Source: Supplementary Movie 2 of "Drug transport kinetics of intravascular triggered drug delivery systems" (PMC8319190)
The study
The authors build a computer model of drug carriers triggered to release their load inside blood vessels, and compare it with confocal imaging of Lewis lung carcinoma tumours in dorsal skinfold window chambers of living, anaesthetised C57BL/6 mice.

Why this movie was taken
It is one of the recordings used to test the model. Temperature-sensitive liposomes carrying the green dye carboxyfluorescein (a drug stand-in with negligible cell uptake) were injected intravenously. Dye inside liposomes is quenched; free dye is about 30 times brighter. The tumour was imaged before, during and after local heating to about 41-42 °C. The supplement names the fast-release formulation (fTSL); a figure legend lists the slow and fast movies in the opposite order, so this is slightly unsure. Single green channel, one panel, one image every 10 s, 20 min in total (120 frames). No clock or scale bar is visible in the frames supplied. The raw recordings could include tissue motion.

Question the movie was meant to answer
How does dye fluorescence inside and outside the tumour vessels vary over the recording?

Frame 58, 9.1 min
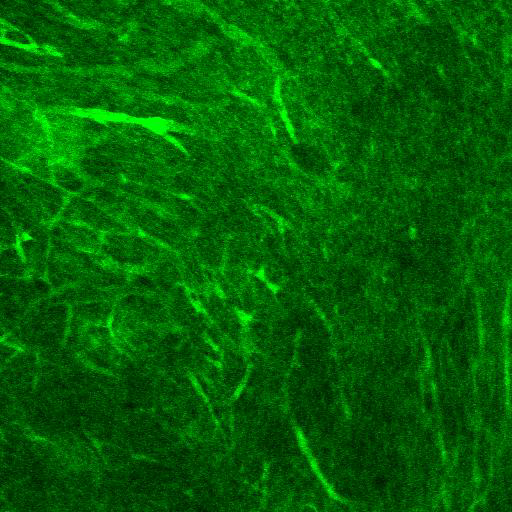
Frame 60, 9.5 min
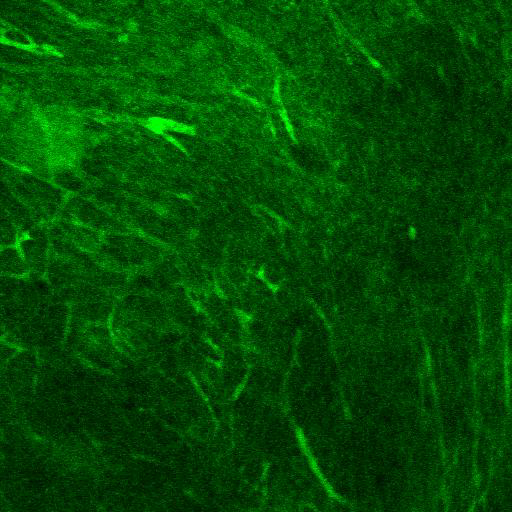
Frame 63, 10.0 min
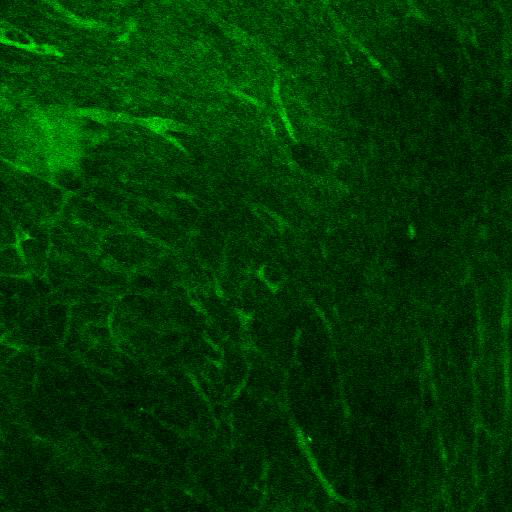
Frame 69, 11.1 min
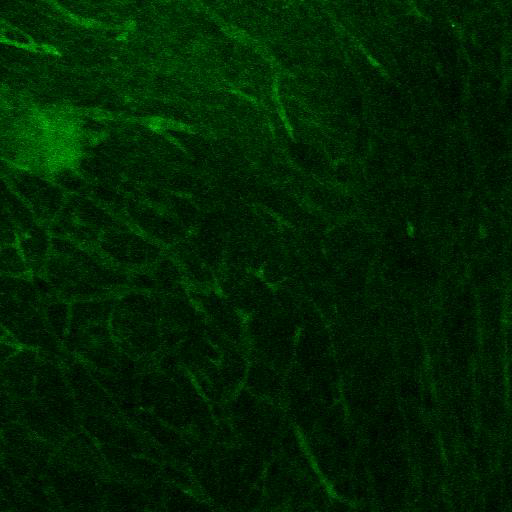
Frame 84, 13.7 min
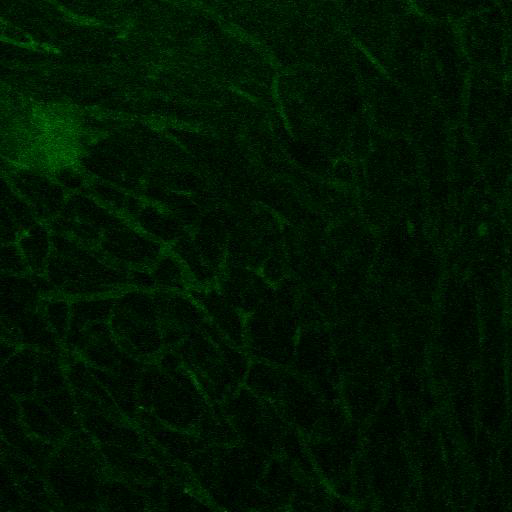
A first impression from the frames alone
The patch keeps a fairly sharp, straight-sided border for minutes although the dye is small and diffusible. Seen: from about 9.5 to 12.5 min the patch ends abruptly toward the forked vessel and at a dark round body below it. Small finger-like spurs beside it persist alongside it. The extent hardly grows, and the border softens only later. Established: a small hydrophilic dye in open interstitium spreads and rounds off its edges. Inference: a physical compartment may hold it (lymphatic wall, fascial or fat-lobule septum, muscle fascicle, vessel sheath), or vessels at the edge may remove dye as fast as it arrives. The spurs could be lymphatic tips or gaps between fibres. The notes treated the patch mainly as an open pool and did not explain its shape.

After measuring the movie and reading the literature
One dye patch drains slowly behind fixed edges
After heating stopped in one mouse tumour, a single patch of tissue about a tenth of a millimetre across kept its green dye roughly three times longer than its surroundings, and two of its four sides stayed narrow for minutes where free spreading of so small a molecule should have erased them; slow local blood flow and fixed tissue structure together are the likeliest reason, but the structure was not identified.

What cannot be tested comes first: this one-channel, one-plane movie holds no label for collagen, fat or lymphatics, so the nature of the border is unknown. Neither other movie is a proper control. Everything below concerns one patch in one animal.

When heating stops, dye drains from most of this tumour in about a minute. A patch roughly 100 by 115 µm near the left edge has a half-time of 220 s, against 80 s beside it and 60 s farther off. Its contrast rises from 1.6 to 4.0 as its neighbour empties. It is the largest but not the only slow region: two exceed 35% retention.

The first reader's border is partly confirmed. Two of four sides are sharp, the right and lower; the left fades gradually and the top is broad. Of eight right-edge bands measured early and late, three widen, one narrows and four do not change; four move inward, two stay and two, where a vessel crosses, move outward. One band doubled in width, but it is not typical. Even that band corresponds to 0.17 µm²/s, about a thousand times slower than free spreading at 150 µm²/s (value quoted). A 2D test that recovered known blurs saw no growth. The ruler-straight look is partly compression: 16-pixel steps grow as the movie darkens, and one sits at the edge. Just after heating the edge lay off that grid, so it is real.

Why does it stay? Tissue to the right was among the darkest 5-9% of the field in six of six windows before the patch stood out; the round body below was dark in five of six. The patch filled after its vessels and later emptied, so it is neither a blood space nor permanently stuck dye. One result went against my first reading: three of four adjoining vessels also clear late. Slow flow therefore explains much of the retention. It does not readily explain narrow sides, since a barrier-free model gives a much wider edge at ordinary diffusion rates, though that model lacked vessel supply.

The best reading (inference, about 55%) is slow local flow beside fixed, dye-poor tissue. Slow flow alone remains possible (22%). A lymphatic sac is unlikely (10%): the spurs match a pattern already present at frames 22-28 (correlation 0.71, null 99th percentile 0.45), so they are not new lymphatic tips.

The paper shows the patch in Fig. 4b without comment and plots field means; Fig. 2 shows none. Fluorescein in collagen-bounded spaces and uneven delivery are known. This is a modest new instance.

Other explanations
1. Slow local blood flow alone, about 22% (raised after). For: 3 of 4 patch vessels clear late. Against: it alone should give a blurred edge in open tissue.

2. Lymphatic or other membrane-lined sac, about 10%. For: late filling, narrow sides, slow emptying. Against: vessels run in or across it, the left side is open, the spur is a pre-existing vessel or track, no emptying along a duct was seen.

3. Vessels at the edge removing dye, about 5%. A vessel leaves the lower right corner and clears early, but none follows most of the right edge (by eye); decay length for 100 µm²/s and 0.01 /s is 100 µm.

4. Depth, focus or codec, about 5%. Focus changed between frames 1-10 and 28-32 and blocks sharpen column 80, but the edge is off the grid at 57-61.

5. Leaked liposomes, dead cells or bound dye, about 3% as sole cause; not separable with one channel.

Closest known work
Nearest, PMC5869738 (opened, passages read): fluorescein held in interstitial spaces bounded by dark collagen bands in human bile duct, also seen in skin dermis; histology extends it to fascia and adipose tissue. Same: small dye held in a fixed tissue pattern. Differs: regular lattice, human, no tumour, no washout kinetics.

PMC8319190 (source, opened): same movie, field means only.

PMC6431439 (opened, passages read): doxorubicin released by heat in rat tumours, patchy delivery, deposition-washout-diffusion model; quotes 40 and 150 µm²/s and fits 2500. No fixed-edge patch, and the drug binds in cells.

PMC9856714 (opened, passages read): review; perfusion, transit time and matrix make delivery uneven.

PMC2746604 (abstract only): collagen slows IgG diffusion in window-chamber tumours.

Left as new: only one example, with a local half-time about three times longer and two narrow sides that persist for minutes.

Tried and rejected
Withdrawn: my first reading that patch vessels clear like others after frame 64 (a check shows 3 of 4 do not), and a wall-permeability estimate that assumed they did. Withdrawn as typical: doubling of edge width, which came from one band. Registered 5-row bands scattered where vessels cross. Half-maximum area merged with vessels. The radial fit of the dark body failed; a line profile of one dark body elsewhere stayed at sigma 1-3 px. The upper sheet edge fitted too poorly to serve as a diffusing control, so no in-movie example of free spreading was found. Static pattern in movie 1 (best blur 1 px in 3 of 3 regions) includes vessels, so it is weak; movie 3 needed 2.5 px. Saturation, duplicate frames and sudden drift rejected. Literature searches gave no direct match.

